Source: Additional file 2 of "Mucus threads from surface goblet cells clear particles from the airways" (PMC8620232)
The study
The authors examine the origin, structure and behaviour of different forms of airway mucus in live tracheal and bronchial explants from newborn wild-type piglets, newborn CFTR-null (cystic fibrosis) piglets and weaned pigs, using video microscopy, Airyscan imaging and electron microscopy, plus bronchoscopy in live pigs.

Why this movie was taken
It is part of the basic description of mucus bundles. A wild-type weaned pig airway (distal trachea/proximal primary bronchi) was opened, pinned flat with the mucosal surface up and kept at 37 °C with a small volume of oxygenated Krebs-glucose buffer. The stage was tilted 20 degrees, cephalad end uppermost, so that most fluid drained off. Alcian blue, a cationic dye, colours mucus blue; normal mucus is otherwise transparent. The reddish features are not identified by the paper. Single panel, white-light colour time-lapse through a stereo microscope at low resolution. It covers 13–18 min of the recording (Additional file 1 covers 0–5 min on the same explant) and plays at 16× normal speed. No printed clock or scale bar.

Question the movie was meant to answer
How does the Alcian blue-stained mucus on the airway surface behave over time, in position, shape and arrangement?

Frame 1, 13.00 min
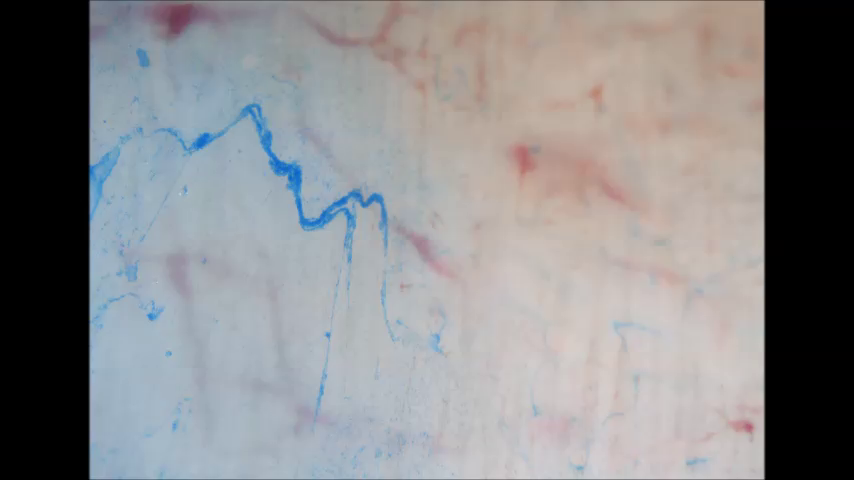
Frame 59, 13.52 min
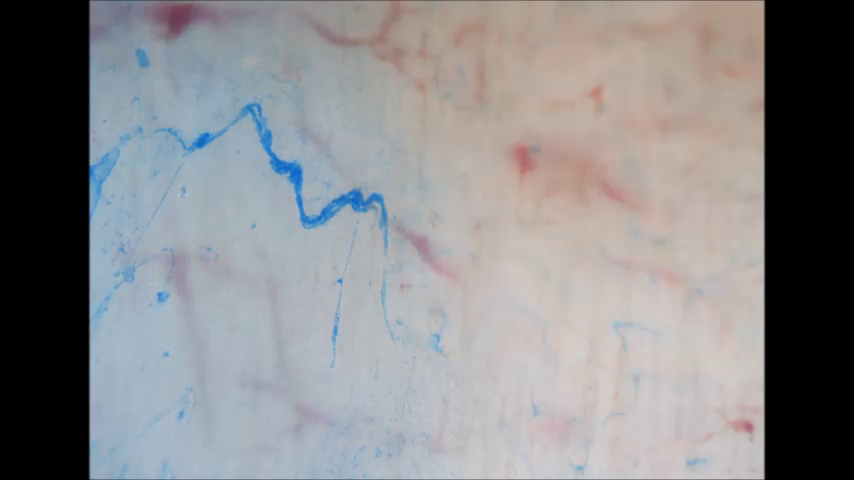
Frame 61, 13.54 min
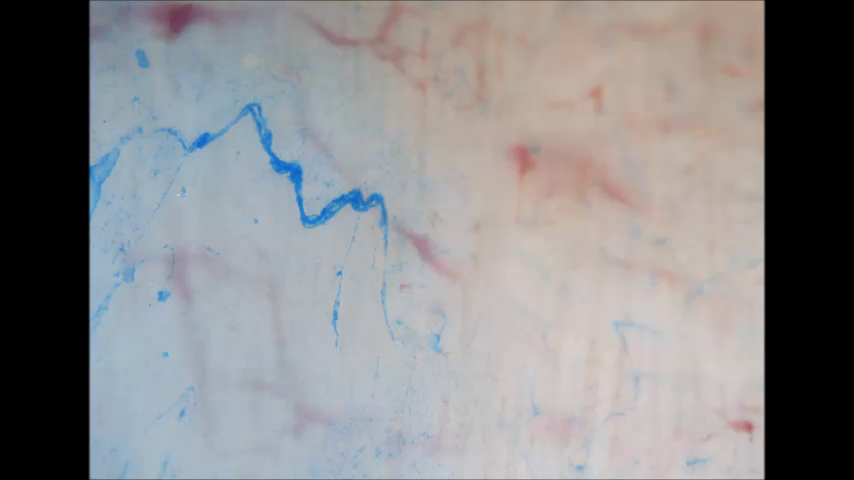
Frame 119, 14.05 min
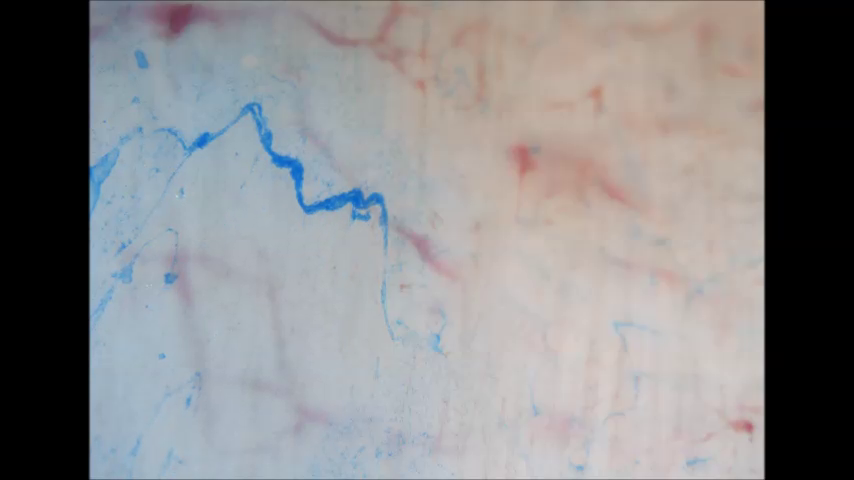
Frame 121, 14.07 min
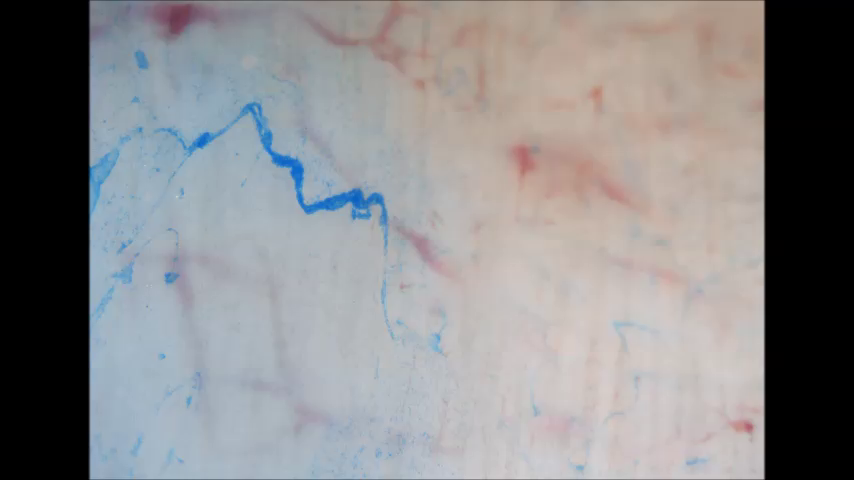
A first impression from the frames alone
Both apparent holds on the arch belong to a slowly sideways-drifting population, so strands may be stretched between two differently moving layers. Seen: the notes call the snagging fleck and the rear clump stationary, but against the fixed vessels both creep sideways throughout, the same way as the isolated fleck. Meanwhile the arch moves headward. The crest kinks at the fleck, then slips off before about 16.0 min. The outer limb pulls off the pale clump near 16.2 min and leaves a stub. Inference: the holds need not be gland openings or fixed epithelium. They could be mucus or debris in a surface film or at the air-liquid interface, with strands bridging that film and the mucus moved by cilia. Shear between the layers would load and break links without any fixed anchor. I know of no description of this as a source of strand tension, but I have not checked the literature.

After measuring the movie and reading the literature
Apparent anchors of a mucus strand are drifting
The two specks that seem to hold one mucus strand on this pig windpipe are not fixed: with two other bits they drift slowly downhill and sideways, perhaps on the draining liquid's surface, while the strand moves uphill, but nothing shows that this drift stretches or breaks it.

The first reader saw that the two things apparently holding a loop of mucus creep sideways. Both do. Against vessels that move 0.4 px or less, the fleck moves 14.5 px left and the pale clump 22 px left in five minutes. The two other isolated bits tracked, a dot (28 px) and a rectangle (7 px), do the same, graded with image height. Stained mucus elsewhere stays put. All four also move downhill, by about 4 to 9 px, though a second tracker disagrees on those distances. The loop travels uphill about ten times faster, near 35 px/min.

What could not be tested is depth, and so which layer the bits lie in. Draining liquid is the best guess. In the earlier movie of the same explant what appears to be the same clump slides caudally at 19 px/min, slowing to 9; here it moves 1.35 px/min. A bright reflection travels with the fleck, but this was established for only one of four drifters. In the earlier movie the fleck meets the stained cord and a reflection appears beyond it while the cord hardly moves. The stage was tilted 20 degrees to drain buffer. Against a simple film, the sideways direction differed earlier, and vertical fluctuations are poorly shared.

Do the bits hold the strand? This is one loop with one contact and one release. It kinks at the fleck for about 40 frames and rises faster afterwards, and leaves a stub on the clump. But it was already slow before reaching the fleck, showed a similar slow-then-fast step elsewhere, and its nodule never slowed. Neither hold (0 of 2) was displaced or recoiled by more than about 0.3 px. Ciliary pull on a passively caught strand, or mere overlap at the fleck, explains as much as shear between layers. The tension idea is not excluded, but the one available test speaks against it.

The source paper says of its bead movie that some beads drifted down with gravity while others went up, and that movie shows both directions. It does not describe this for the Alcian blue movies; Fig. 1B does not mark the drifting bits. Earlier work explains holding by MUC5AC on the epithelium or gland-duct anchoring. What remains is mainly a caution: objects that look like anchors in a tilted explant may be drifting. A focus series or a level stage would decide it.

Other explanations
1. Gland openings or fixed epithelial anchors: against, 2 of 2 holds move 15-22 px relative to vessels and static stained points. About 0.03.

2. Whole-tissue or camera drift: against, vessels 0.4 px or less. Below 0.02.

3. Mucus sliding on the epithelium under gravity, or carried in bulk liquid or an eddying ciliary flow, not at the interface: fits the drift and the changing sideways direction; fits less well with the glints, the slowing and the crossing of the cord. About 0.2.

4. Overlap only, no hold. For: fleck crossed the cord without clear displacement in file 1; no deflection or recoil here; crest slow before contact; nodule never slowed. Against: kink, faster rise on leaving, stub on the clump. About 0.45 at the fleck, 0.3 at the clump.

5. If contact is real: the holds are passive snags and the tension is simply ciliary pull. Preferred over shear loading, because the holds move 3-4 px/min sideways against 35 px/min for the arch.

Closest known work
PMC8620232 (opened; nearest): beads drift down while others go up on the same tilted preparation; bundles attach and detach. Left as new: stained mucus bits do the same, and two that look like strand holds belong to them.

PMC5596833 (opened, passages): bundles float on and in the airway surface liquid, move slower than it, and are proposed to be held at multiple epithelial sites by MUC5AC. Same: relative motion of strand and liquid, several holds. Differs: holds are epithelial.

PMC9060506 (opened, passages): cilia stretch strands anchored at gland ducts, with recoil in CF. Differs: fixed anchors; no recoil here.

PMC13345036 (opened, passages; preprint): size-dependent transport at an air-liquid interface. Differs: no counter-drifting layer in the passages read.

PMC7541087 (search abstract only): gland strands drive transport. Five searches of open titles and abstracts gave no description of surface-film shear as a source of strand tension.

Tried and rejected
Stage/tissue drift. Deflection or recoil of the holds: none above about 0.3 px. Track of the second glint pair failed. clumpLow template failed. First crest detector returned its search limit; the second is usable only from about frame 240. The small-template tracker disagrees with the main one on y. The file 1 fleck-glint track lost its target after about 0.9 min, and the glint beyond the cord could not be followed back, so the crossing rests on the fleck template to frame 380 plus image sheets. Rigid rotation is not an exact fit: by inference from a check, dx changes about -0.075 per px of height and dy about 0.04 per px of width. The file 3 and file 7 counts use a coarse tracker with some false matches.

